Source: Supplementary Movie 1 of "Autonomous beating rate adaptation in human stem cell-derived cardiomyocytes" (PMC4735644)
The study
The authors make cardiomyocytes from human pluripotent stem cells as three-dimensional clusters called embryoid bodies, keep them for 7 days in small bioreactor wells between carbon rods with electrical pulses at 0.5, 1 or 2 Hz or with no pulses, and test what this does to the cells' structure and contractile behaviour.

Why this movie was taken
It is the unstimulated control, one of four movies, one per group. It shows a single field in transmitted light (methods: phase contrast, inverted microscope, 37 °C), with no fluorescent marker; grey levels show only how light passes through the sample. Full experiments used the hES02 embryonic stem cell line and key ones were repeated with the C2A iPS line; the line here is not stated. Videos were recorded at 15 or 30 frames per second depending on the camera; which applies here is not stated. No clock or scale bar. The dark structures at the right are not identified.

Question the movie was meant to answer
Without any electrical stimulation, does the embryoid body move on its own, and if so where, how often and how regularly?

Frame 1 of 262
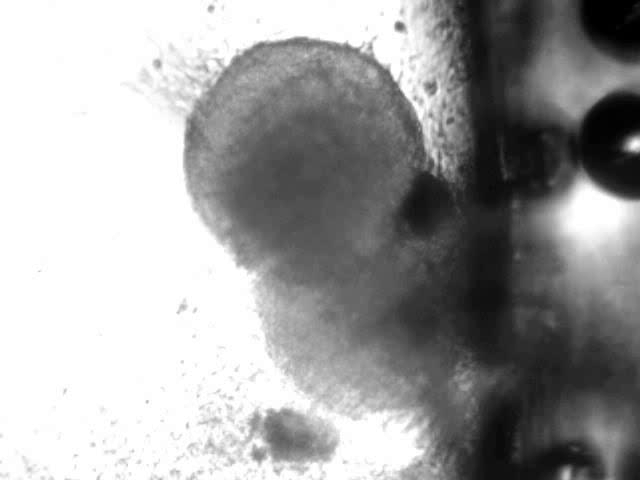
This embryoid body is a human cardiac microtissue: cardiomyocytes differentiated from pluripotent stem cells and packed together, usually with some non-muscle cells. In such tissue, pacemaker-like cells typically depolarise spontaneously, through the funny current and calcium released rhythmically from the sarcoplasmic reticulum. Gap junctions pass the action potential to neighbours, calcium enters and triggers further release, and sarcomeres shorten, so a coupled region twitches as one. Because this body received no pulses during its week in culture, any beat must come from its own pacemakers. The movie therefore tests whether such a rhythm exists, how regular it is, and how much of the tissue it recruits.

The tissue is a smooth-edged, rounded lobe joined to a broader, less sharply bounded mass, with a small separate clump nearby. Light dims toward the lobe's core, as expected where many cell layers overlap, so darkness here reports thickness rather than cell type or death. Cells fringe the lobe's upper flanks and appear to have spread onto the substrate, probably anchoring it; a tethered body would deform locally rather than shift as a whole. One still frame cannot show whether the tissue is contracted or relaxed, or which parts are muscle, so this serves as the reference shape.

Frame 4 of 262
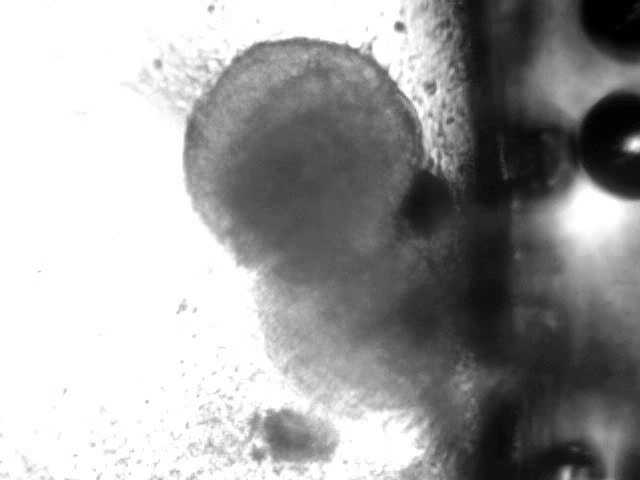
Two parts of this embryoid body are moving, and not together. The lobe probably starts a spontaneous twitch: it is almost still at first, then the tissue under its flank above the dark body pulls inward within the last frame step, about 33 to 67 ms at the stated recording rates. The thin rim barely follows yet, so a pale crescent opens between rim and interior. The likely cause is a group of coupled cardiomyocytes shortening after an action potential and calcium release, with the rim lagging as a softer or less contractile layer. The dark body at the lobe's foot begins to be drawn toward it.

Over the same frames, before the lobe moves, the lower mass is already shifting back toward the lobe by roughly 1% of the lobe's diameter. That fits muscle there relaxing from a contraction begun before the recording, although recoil of passive tissue is possible. Slow migration or swelling would not be this fast in either place. One onset and one release say nothing yet about rhythm.

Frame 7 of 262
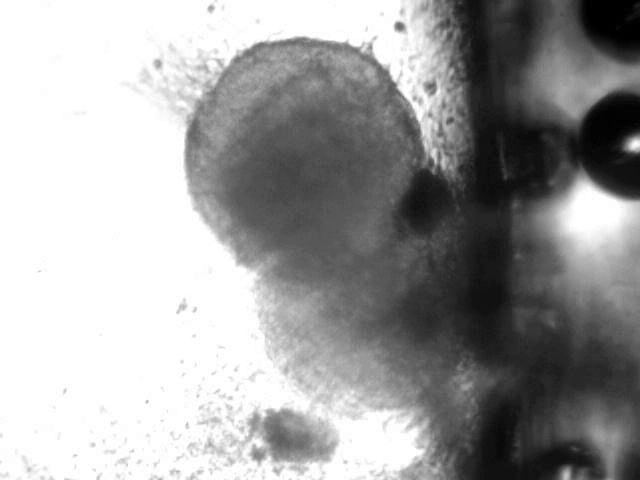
The embryoid body passes the peak of the lobe's twitch and begins to release. At frames 5 and 6 the flank above the dark body has pulled in by a little over 1% of the lobe's diameter. The rim now follows, and the opposite free flank comes in by about 0.5%, slightly later. The lobe's interior darkens as its outline narrows, so tissue is probably thickening along the light path while it shortens across it. By frame 7 the pale crescent is closing but the free flank is still drawn in.

The strain does not end at the lobe. The spread cells on both sides shift toward it, and the dark body is pulled up against it, as expected of attached tissue being tugged. The lower mass finishes its own return over these frames. A deformation that outlasts one frame and then eases fits cardiomyocyte contraction better than a focus change. Calcium is probably being pumped back into the sarcoplasmic reticulum so that cross-bridges detach, although neither is visible here. This is still one candidate beat.

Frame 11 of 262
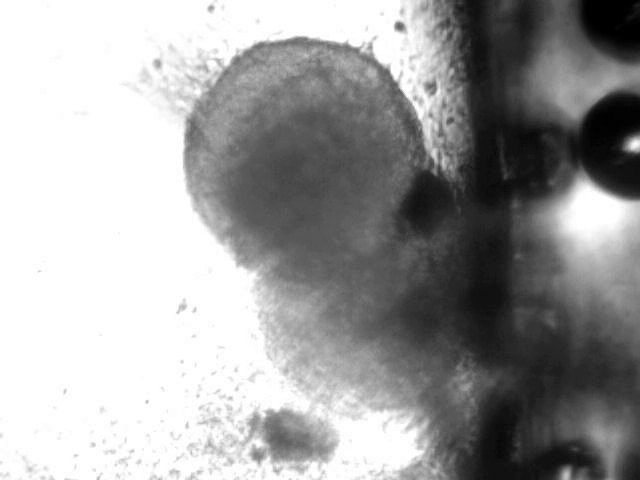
The embryoid body's lobe completes its release, which strengthens the reading of a spontaneous beat. The free flank eases outward, the flank above the dark body fills back as the pale gap closes, and the spread cells and dark body slip back with it. Nearly all of this recovery comes in the first one or two frame steps. Shortening took one to two frames and release slightly longer. That modest asymmetry fits cardiac muscle, where calcium removal, cross-bridge detachment and elastic recoil take longer than calcium-triggered shortening.

Once the lobe is almost at rest, the lower mass makes a small movement of its own. At about frame 10 its tissue jerks slightly toward the lobe within one frame, and the dense diagonal streak in it sharpens. The lobe is not pulling at that moment, so the jerk probably comes from a small contractile group in or beneath the lower mass. A second lobe twitch is still needed to establish a rhythm.

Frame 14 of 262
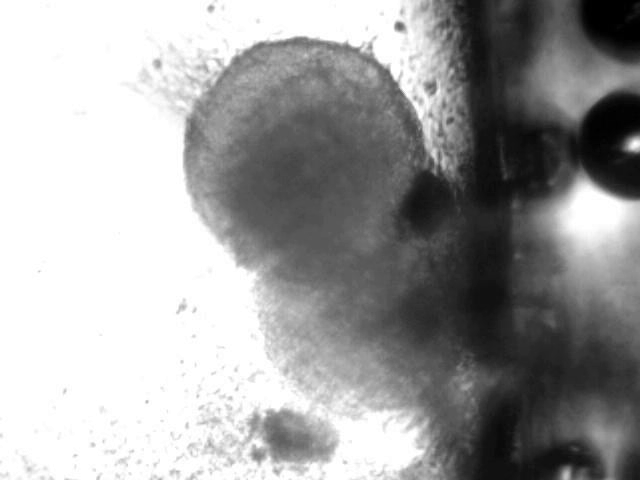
The lobe rests between beats while the lower mass settles after its small jerk. The lobe's outline does not change and no pale crescent opens under its rim, so its cardiomyocytes have probably finished relaxing. In the lower mass, the dense diagonal streak running toward the lobe's base becomes shorter and more diffuse over two frames and then stays that way, while the outer border of the mass and the separate clump remain in place.

The sequence of a one-frame jerk followed by a fade over about three frames resembles a very brief twitch and its relaxation. It began after the lobe had already released, so passive recoil from the lobe's pull is a poor explanation. The movement is small, and no marker shows whether the cells under the streak are muscle. Whether it recurs, and whether it keeps a fixed delay after the lobe, will decide if it is driven by the lobe or by its own pacemaker.

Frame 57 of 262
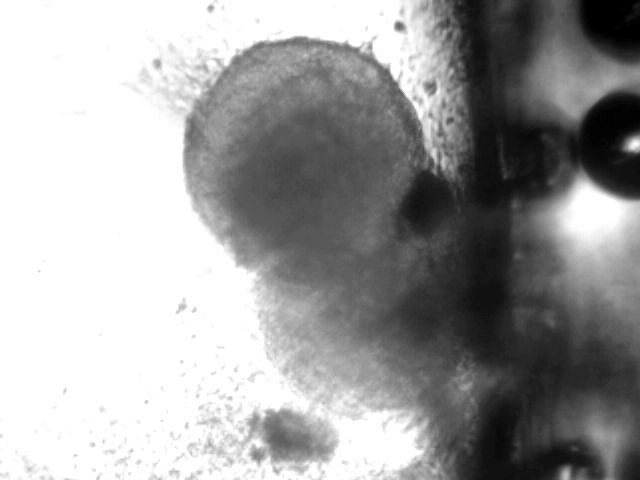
The embryoid body beats repeatedly without pacing, and from more than one place. The lobe twitches three more times, near frames 18, 32 and 46, at intervals of 13 to 14 frames, 0.45 or 0.9 s at the possible recording rates. Each time the flank above the dark body draws in within about two frames, releases over two to three, and the lobe returns to the same resting shape. The same coupled cardiomyocytes are probably recruited from a steady pacemaker, with matrix and anchorage restoring the shape.

The lower mass contracts once, starting at about frame 32: its tissue shifts by up to 1 to 2% of the lobe's diameter, its thin margin darkens as though thickening, and it needs about six frames to recover. This starts together with one lobe beat, but the lobe beats before and after it have no such partner, so the lobe is not driving it one for one. The brief streak jerk also recurs, near frames 19, 30, 43 and 52, at varying delays from the lobe. The tissue therefore probably contains several contractile groups that are poorly coupled.

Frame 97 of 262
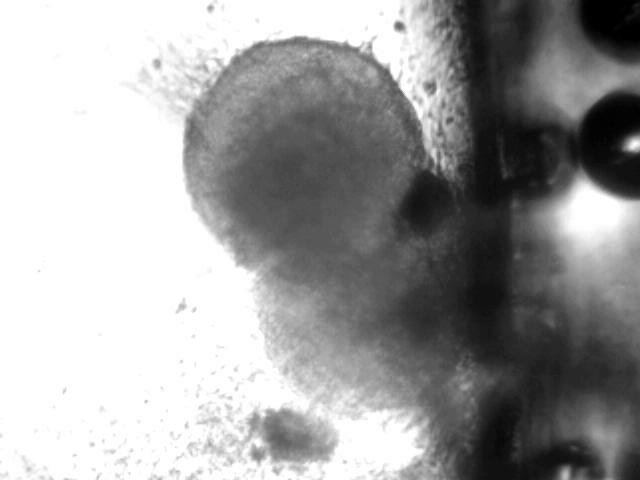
The lower mass of this embryoid body contracts on its own while the lobe is resting. At about frame 92, midway between two lobe beats, tissue throughout the lower mass shifts abruptly, different parts moving by different amounts and in different directions, so it deforms rather than drifts. Its margin darkens and extends slightly. It peaks about two frames after it starts and has largely recovered by frame 97. The lobe flank opens no crescent then, and only its base and the dark body are tugged toward the lower mass. A similar contraction began near frame 62, 30 frames earlier. This is active muscle with a slower pacemaker, or muscle that follows only some impulses from a faster source.

The lobe keeps its own faster rhythm, twitching near frames 59, 72 and 86, again 13 to 14 frames apart. At each beat the inner tissue moves first and furthest and the thin rim follows, so the rim lags rather than staying put. The small streak jerks continue between these beats. Independent timing in touching tissue suggests that few action potentials cross the junction, although the two parts pull on each other mechanically.

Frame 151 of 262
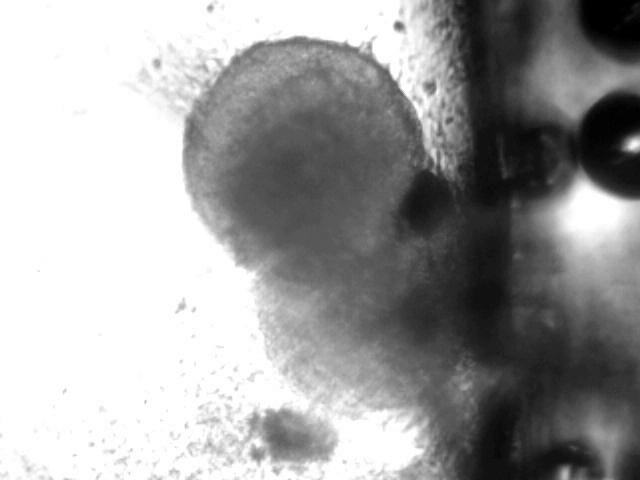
The embryoid body goes on running at least two rhythms side by side. The lobe twitches four times, near frames 99, 113, 126 and 139, still 13 to 14 frames apart, about 1.1 or 2.2 beats per second depending on the recording rate. Its site, speed and extent are unchanged, so calcium handling probably recovers fully between beats. With each lobe beat the spread cells shift toward it, and the dark body and lower mass are drawn up slightly, which fits passive pulling through shared attachments.

The lower mass makes one large contraction of its own, beginning near frame 122, about 30 frames after its last and a few frames before a lobe beat. Its position in the lobe's cycle differs from the earlier contractions, which argues against a fixed electrical delay from the lobe. The small streak jerks come near frames 101, 110, 119, 133 and 142. The one at 119 comes about three frames before the large contraction, as did the jerks at 89 and 60. A small fast group may therefore trigger the lower mass only on some of its beats, as in partial conduction block, though that is a guess from movement alone.

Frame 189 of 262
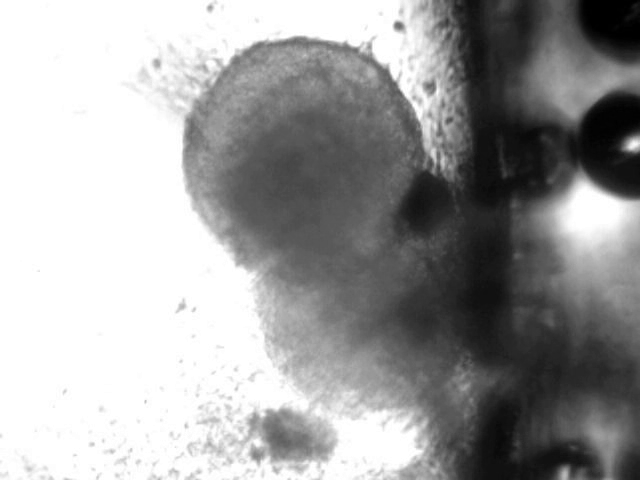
The lower mass is again relaxing from a contraction of its own while the lobe rests. It began to shift near frame 185, peaked about two frames later and is still returning now, so its streak and margin look denser than in the lobe's other rests. The previous lower contraction began near frame 155, again about 30 frames earlier. One started two frames into a lobe beat, the other in the lobe's rest, so the two parts still keep separate time.

The lobe has beaten three more times, near frames 153, 166 and 180, 13 to 14 frames apart, with no visible drift in its resting shape and no loss of shortening. A stable dominant pacemaker, its slow depolarisation filling the quiet phase, would explain this timing, although electrical activity is not seen. The streak jerks recur near frames 153, 166, 175 and 183, and the one at 183 again comes two to three frames before the large contraction. A repeated short lead like this favours a link within the lower mass more than a link to the lobe.

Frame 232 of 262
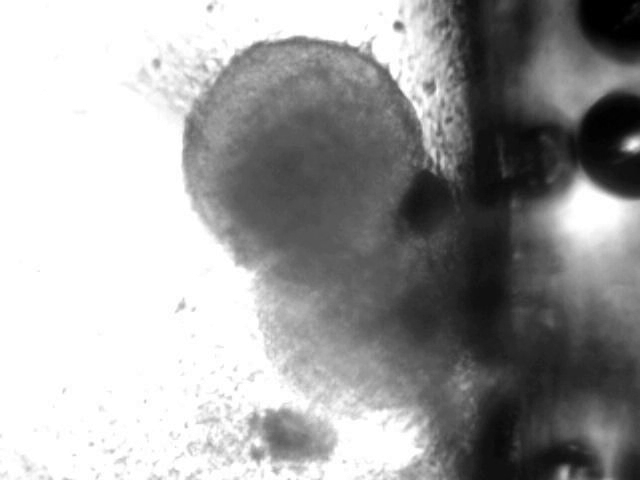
The lobe sustains its own beat, and three more cycles near frames 193, 207 and 220 leave its outline and dense core essentially unchanged. In each, the inner tissue of the flank above the dark body draws in within two frames, the rim follows, and most of the release takes two to three frames, leaving about eight frames of rest. Fast shortening, slower release and a long quiet phase again fit a coupled group of cardiomyocytes clearing its calcium before its pacemaker fires again.

The lower mass contracts once in the same period, starting near frame 216 in the last part of a lobe rest, 31 frames after its previous contraction. Its recovery overlaps the next lobe beat, so its tissue is then pulled two ways: by its own release and by the lobe. By this frame both parts are at rest and the streak looks faint. The streak jerks come near frames 197, 206, 213 and 225, and the one at 213 again leads the large contraction by about three frames.

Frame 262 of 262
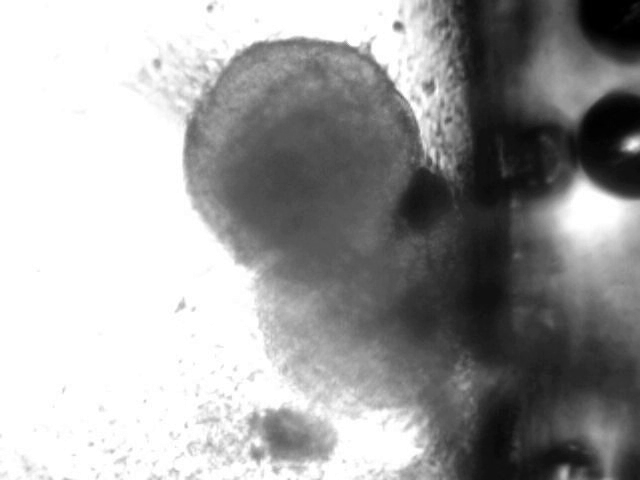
The lobe is caught in another spontaneous beat as the movie ends. It has twitched near frames 234 and 247 and contracts again from about 260. The pale gap is open beneath the flank above the dark body, and both sides of the lobe sit inward of the resting outline, so shortening loads the whole lobe, with most strain at that flank. This beat comes about 256 frames after the first, which is 19 cycles of 13 to 14 frames, or 1.1 or 2.2 beats per second. A stable intrinsic pacemaker is the simplest explanation.

The lower mass contracts once more near frame 247, this time at the same moment as a lobe beat. Two rhythms of about 13.5 and 31 frames must sometimes coincide, so this overlap alone does not show coupling, and its earlier contractions fell at many points of the lobe's cycle. The lower mass has finished recovering before the last lobe beat, which draws it slightly toward the lobe. The separate clump only shifts faintly when its neighbours pull and shows no beat of its own.

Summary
This embryoid body is cardiac tissue that drives itself, and at least two parts of it beat to different rhythms. In the lobe, pacemaker-like cardiomyocytes probably depolarise spontaneously, gap junctions spread the action potential, and calcium-triggered sarcomere shortening deforms the tissue. Only the deformation is visible. The lobe twitches 20 times from about frame 4 to frame 260, on average every 13.5 frames: 0.9 s at 15 frames per second or 0.45 s at 30. Its flank draws in by a little over 1% of the lobe's diameter within about two frames, its interior darkens as if thickening, and most of the release takes two to three frames. The rim follows the inner tissue late, which opens the pale gap. Resting shape is unchanged apart from a slow drift of the whole field, and the twitch does not weaken.

The lower mass contracts separately. It is already relaxing when the movie starts, and new contractions begin near frames 32, 62, 92, 122, 155, 185, 216 and 247, on average every 31 frames. Its tissue shifts by up to 1 to 2% of the lobe's diameter and takes about six frames to recover. A third, much smaller movement, a one-frame jerk with sharpening of the streak, recurs about every 10 frames in the lower mass.

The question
Yes, the embryoid body moves on its own, and the movie answers this clearly. Where: in the lobe, most at the flank above the dark body, and independently in the lower mass. The spread cells, the dark body and the separate clump shift only faintly with their neighbours, so they are probably pulled. How often: about 1.1 or 2.2 beats per second for the lobe and 0.5 or 1.0 for the lower mass, because the recording rate is unknown. Small spheroids of human iPS-derived cardiomyocytes elsewhere beat at 0.33 to 1.26 per second (PMC12900431), which sits more easily with the slower reading but does not settle it. How regularly: lobe intervals are all 13 or 14 frames, with no pause or extra beat, and lower-mass intervals are 30 to 33. The body as a whole is therefore not one regular beat. In the movies of the stimulated groups, the body beats about every 31 frames (0.5 Hz), every 48 to 70 (1 Hz) and every 27 to 28 (2 Hz), but one body per group, at possibly different recording rates, cannot show an effect of stimulation.

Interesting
First, touching tissue keeps two rhythms. Lower-mass contractions fall anywhere in the lobe's cycle, twice at the start of a lobe beat and at least once wholly in its rest, and the lobe's timing is not visibly disturbed by them. I am confident of the independence. The cause is a guess: few gap junctions or non-muscle cells at the junction could block conduction while mechanical pull still crosses it. Voltage imaging of both parts, connexin-43 and troponin staining, and pacing one part to see whether the other follows would test this.

Second, the small streak jerks come about three times per lower-mass contraction, and the third usually leads the large contraction by two to three frames. A fast group that captures the lower mass only every third beat, a 3:1 conduction block, would explain this. I am fairly confident of the timing and unsure of the mechanism, since the source lies in or under thick tissue. High-speed calcium imaging would show whether each jerk starts an impulse that dies out.

Third, the lobe is very even for tissue never paced. One dominant pacemaker could explain this, and human embryonic stem cell-derived cardiomyocytes include nodal-like cells that contract faster than working-type cells (PMC7368005). Calcium or voltage imaging with and without ivabradine, which blocks the funny current, would locate the initiation site and test its part in setting the pace.

